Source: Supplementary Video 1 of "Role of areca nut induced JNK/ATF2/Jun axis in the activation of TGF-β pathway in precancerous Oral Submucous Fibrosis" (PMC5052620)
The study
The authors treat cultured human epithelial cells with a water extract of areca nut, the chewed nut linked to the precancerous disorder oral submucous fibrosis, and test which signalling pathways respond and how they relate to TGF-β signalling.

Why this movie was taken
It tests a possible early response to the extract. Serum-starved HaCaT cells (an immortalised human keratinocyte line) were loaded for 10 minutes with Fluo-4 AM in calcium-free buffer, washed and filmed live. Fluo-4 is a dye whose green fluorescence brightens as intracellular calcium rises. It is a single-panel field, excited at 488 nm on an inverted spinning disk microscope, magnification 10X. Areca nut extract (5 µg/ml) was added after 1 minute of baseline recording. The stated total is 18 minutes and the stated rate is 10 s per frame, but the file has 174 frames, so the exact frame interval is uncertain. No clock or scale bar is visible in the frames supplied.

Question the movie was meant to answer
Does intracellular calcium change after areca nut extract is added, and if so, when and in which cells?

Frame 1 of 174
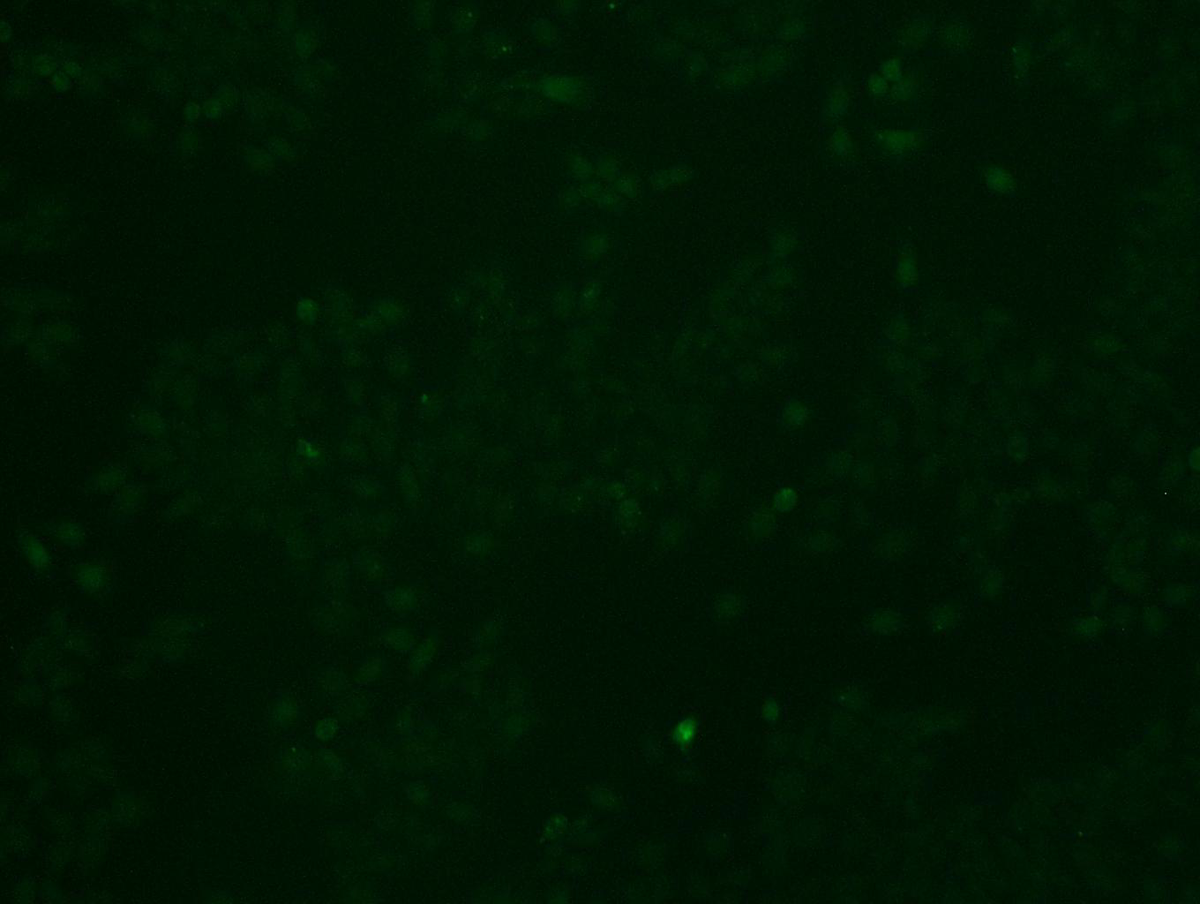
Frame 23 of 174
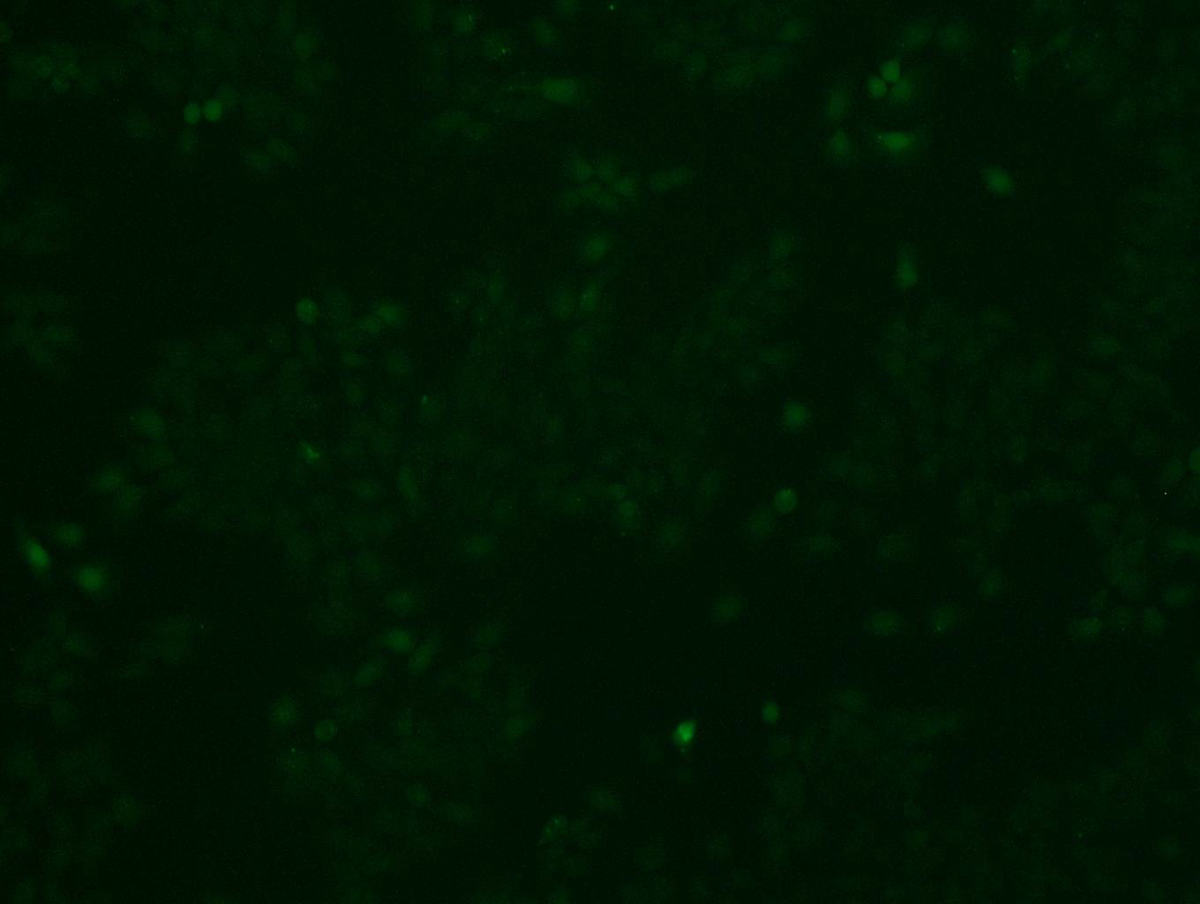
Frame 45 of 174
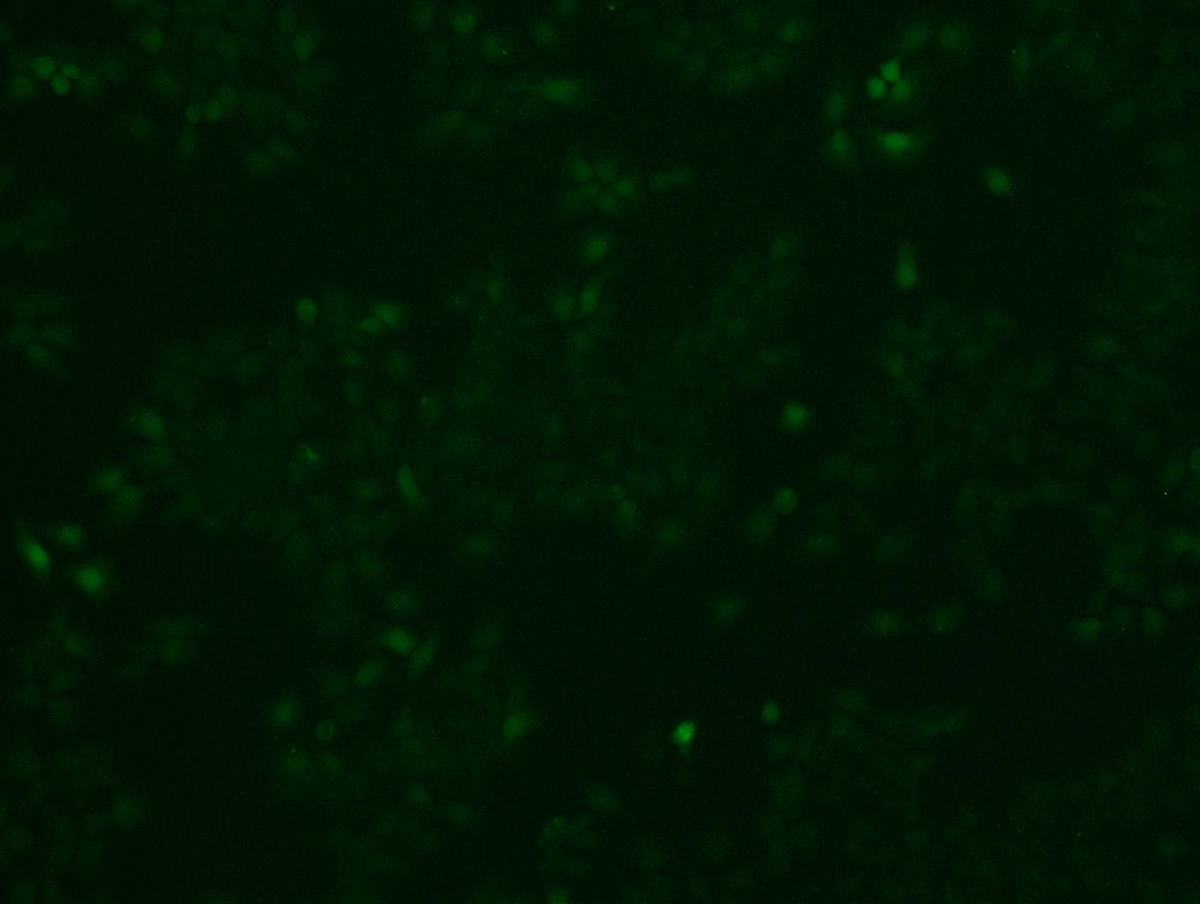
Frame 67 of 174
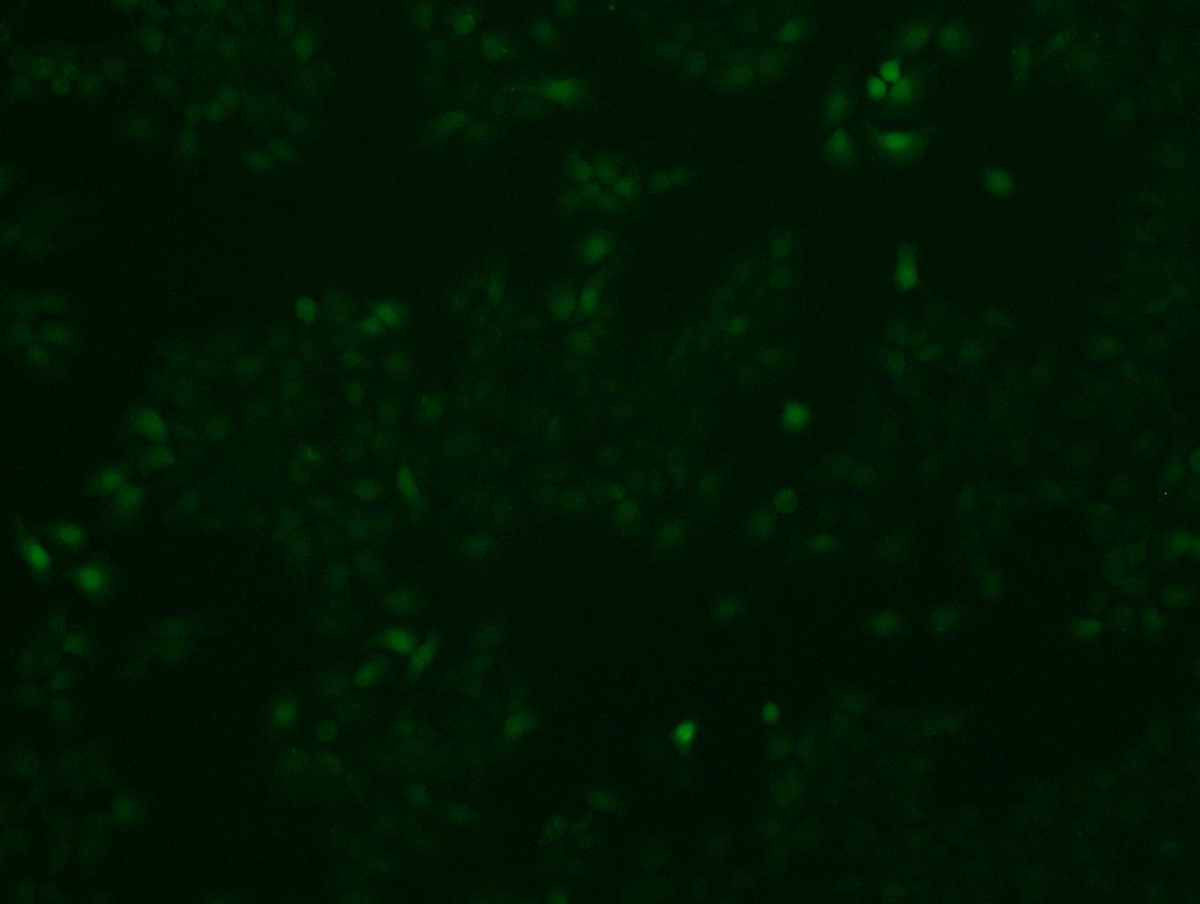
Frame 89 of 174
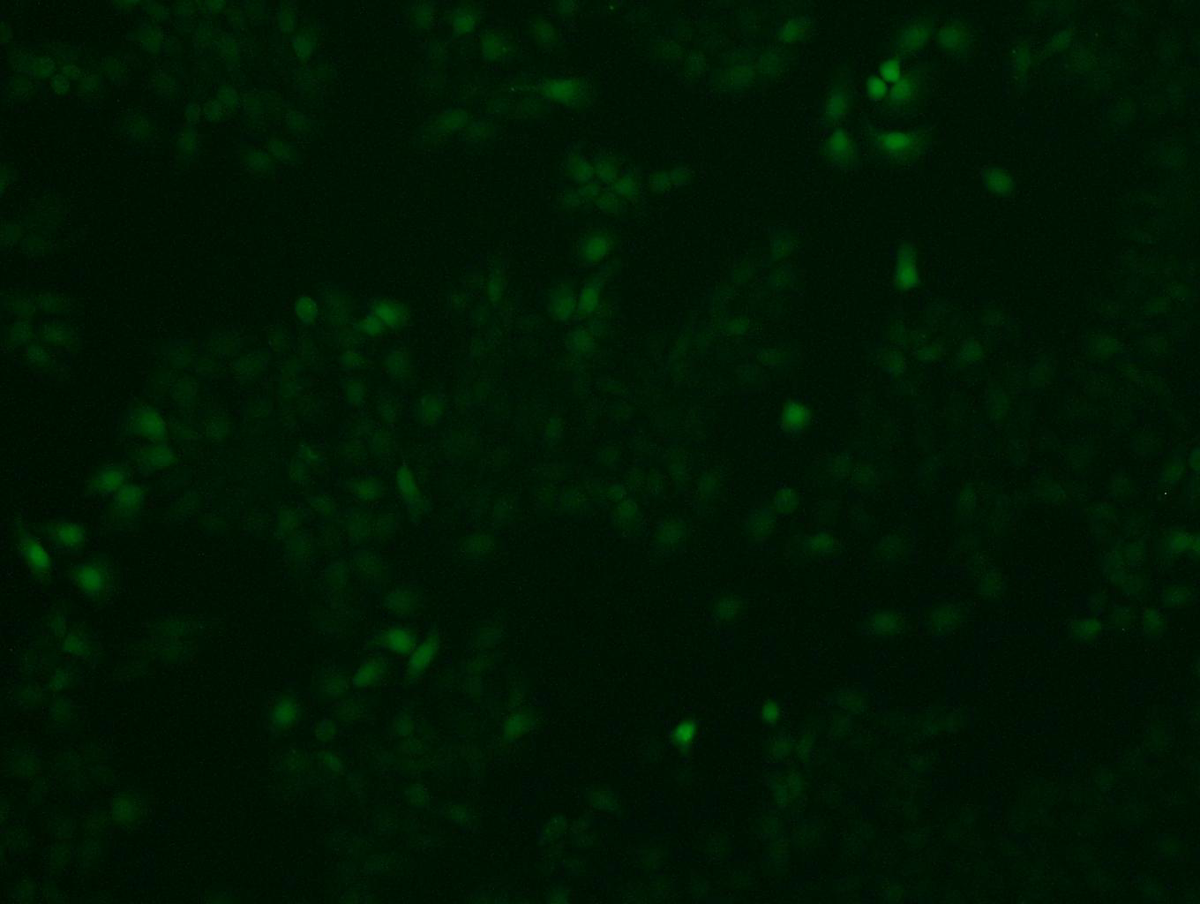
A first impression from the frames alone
A delayed burst of mostly single calcium transients after a quiet start. Seen: almost no cell fires before about frame 20. Many then rise within one to three frames and recover, nearly always once, and new events become rare after about frame 67. Known: dye de-esterification cannot make a signal fall. Inference: a shared stimulus starts a one-shot release or entry event with a cell-specific delay, followed by desensitisation, a refractory period or store depletion. Without a vehicle-only addition, the cause could be the extract or ATP released by the disturbance. The events are longer and less repetitive than the spontaneous HaCaT transients cited in the notes.

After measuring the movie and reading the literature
Single delayed calcium pulses, cause not controlled
In one uncontrolled film, about one in five cell regions (85 of 442) brightened abruptly, each at its own time and nearly always only once, mostly in the first five minutes after areca nut extract was probably added; whether the extract or the act of adding it was the trigger was not tested.

What cannot be tested comes first. There is one film, no vehicle-only addition, about ten frames of baseline, no second dose and no inhibitor imaging. The film can show what the cells did, not why.

It contains two signals. Most cells creep brighter throughout, including those that never fire (median +47%); the endpoint stills of Fig. 5b show this. Between those endpoints is an event the stills miss: scattered cells brighten abruptly, one after another, and many fade again.

Of 442 cell-sized regions, 85 showed such a rise: none before frame 16, 78 in frames 16-60, and 7 later. A second measurement with small windows gave 60 events and the same timing. Synthetic transients were found equally well early and late, so neither quiet period is a blind spot for large events. Small spontaneous HaCaT oscillations of the published size would, however, be missed. Rises took about 3 frames and half-decay about 11.

Two parts of the first reading need narrowing. Only 53 of 84 fell below half amplitude within 20 frames; others held a plateau or climbed. And 'once' applies to large, fast repeats: the search would have caught 98-100% of full-size second events but only 4-39% of quarter-size ones. It found none, though one of 57 plotted traces shows a slower second hump. Chance would give about seven repeaters.

The clock can be tightened. Two round cells change rank late in the movie, and the '18 min' still matches a frame between about 141 and 174, so 6.2-7.7 s per frame. On the faster figure addition falls near frame 10-11, and the burst follows about half a minute to five minutes later.

Clustering suggests a shared trigger; a lack of significant neighbour synchrony suggests that each cell keeps its own delay. Weak coupling and a weak top-to-bottom gradient remain possible. Touch-released ATP gives HaCaT cells instant waves, a poor but uncontrolled fit. Spontaneous oscillations are shorter and repetitive. Desensitisation or store depletion is a guess. The extract is a plausible trigger because aqueous areca extract mobilises calcium in immune cells; the paper's muscarinic evidence is blots.

Mixed and delayed responses to one stimulus are known in epithelial monolayers. What is left as new is modest: their latency, fraction and near-single firing in HaCaT cells after areca addition, in one uncontrolled film.

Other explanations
1. Disturbance of the dish releasing ATP (0.3). For: touching one HaCaT cell releases ATP and raises Ca2+ in it and its neighbours through P2Y2 (PMC3594229). Against: that is instant and wave-like; here latencies spread over minutes without significant neighbour synchrony. Not excluded: no vehicle run. 2. Spontaneous activity or settling after loading and PBS wash (0.15). For: 50.7% of cells oscillate in untreated confluent HaCaT cultures (PMC3640006); baseline is about 10 frames. Those events (0.08 dF/F, 12.6 s) would be invisible here, since 3 levels is about 0.4 dF/F for a median ROI, so 'quiet' means only 'no large event'. Against: those are short and repetitive, these about 70 s at half-decay and nearly always single. 3. Focus, drift, lamp or codec artefact (0.03). Drift and global jitter overlap the start of the burst, but single cells rise and fall while neighbours stay flat, and common-mode change was subtracted. 4. Slow creep mistaken for the burst: no; non-responders also creep up, median +47% at the end, responders +32%; cause of the creep (calcium, dye de-esterification, focus) unknown.

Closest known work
Nearest for the stimulus: PMC5773534 (opened): areca extract at 50 ug/ml raises Ca2+ by release and entry in RBL-2H3, Jurkat, U937 and PBMC, with activity in the aqueous fraction; 100 uM arecoline acts only when M1 receptors are overexpressed. Differs: immune cells, averaged traces, ten times the dose. Nearest for the behaviour: PMC4387530 (opened): Fluo-4 urothelial monolayers given ATP sort into rapid, slowly rising, peak-baseline, peak-plateau and spiking classes. Differs: about 80% respond rapidly and 47% then spike or peak again. PMC3640006 (opened): spontaneous repetitive HaCaT oscillations, 12.6 s. PMC3594229 (opened): touch-evoked ATP and P2Y2 waves in HaCaT. PMC4264234 (abstract only): all five muscarinic subtypes in HaCaT. PMC10748297 (opened): cites PLC/IP3/Ca2+ in arecoline contraction of fibroblasts. PMC3526649 (opened): earlier HaCaT areca study, no Ca2+ imaging in passages read. Left as new: the latency spread, the 19% responding fraction and near-absence of large repeats in HaCaT after areca addition, in one uncontrolled film.

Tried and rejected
Tested and rejected as causes of the burst: drift, duplicated frames, global jitter (frames 11-17, step at 86), symmetric noise, time-varying sensitivity, choice of ROI size. Wave or neighbour spread: not significant, though merging removed some synchronous close pairs and the 18-30 px excess (25% vs 14%) leaves weak coupling possible. Margin preference: responders and all ROIs have the same local density (median 6 and 6). 'Recover' for nearly all cells: rejected (53 of 84). 'No repeat of any size': not supportable. Searches found no single-cell areca or arecoline Ca2+ imaging in keratinocytes among the papers returned.

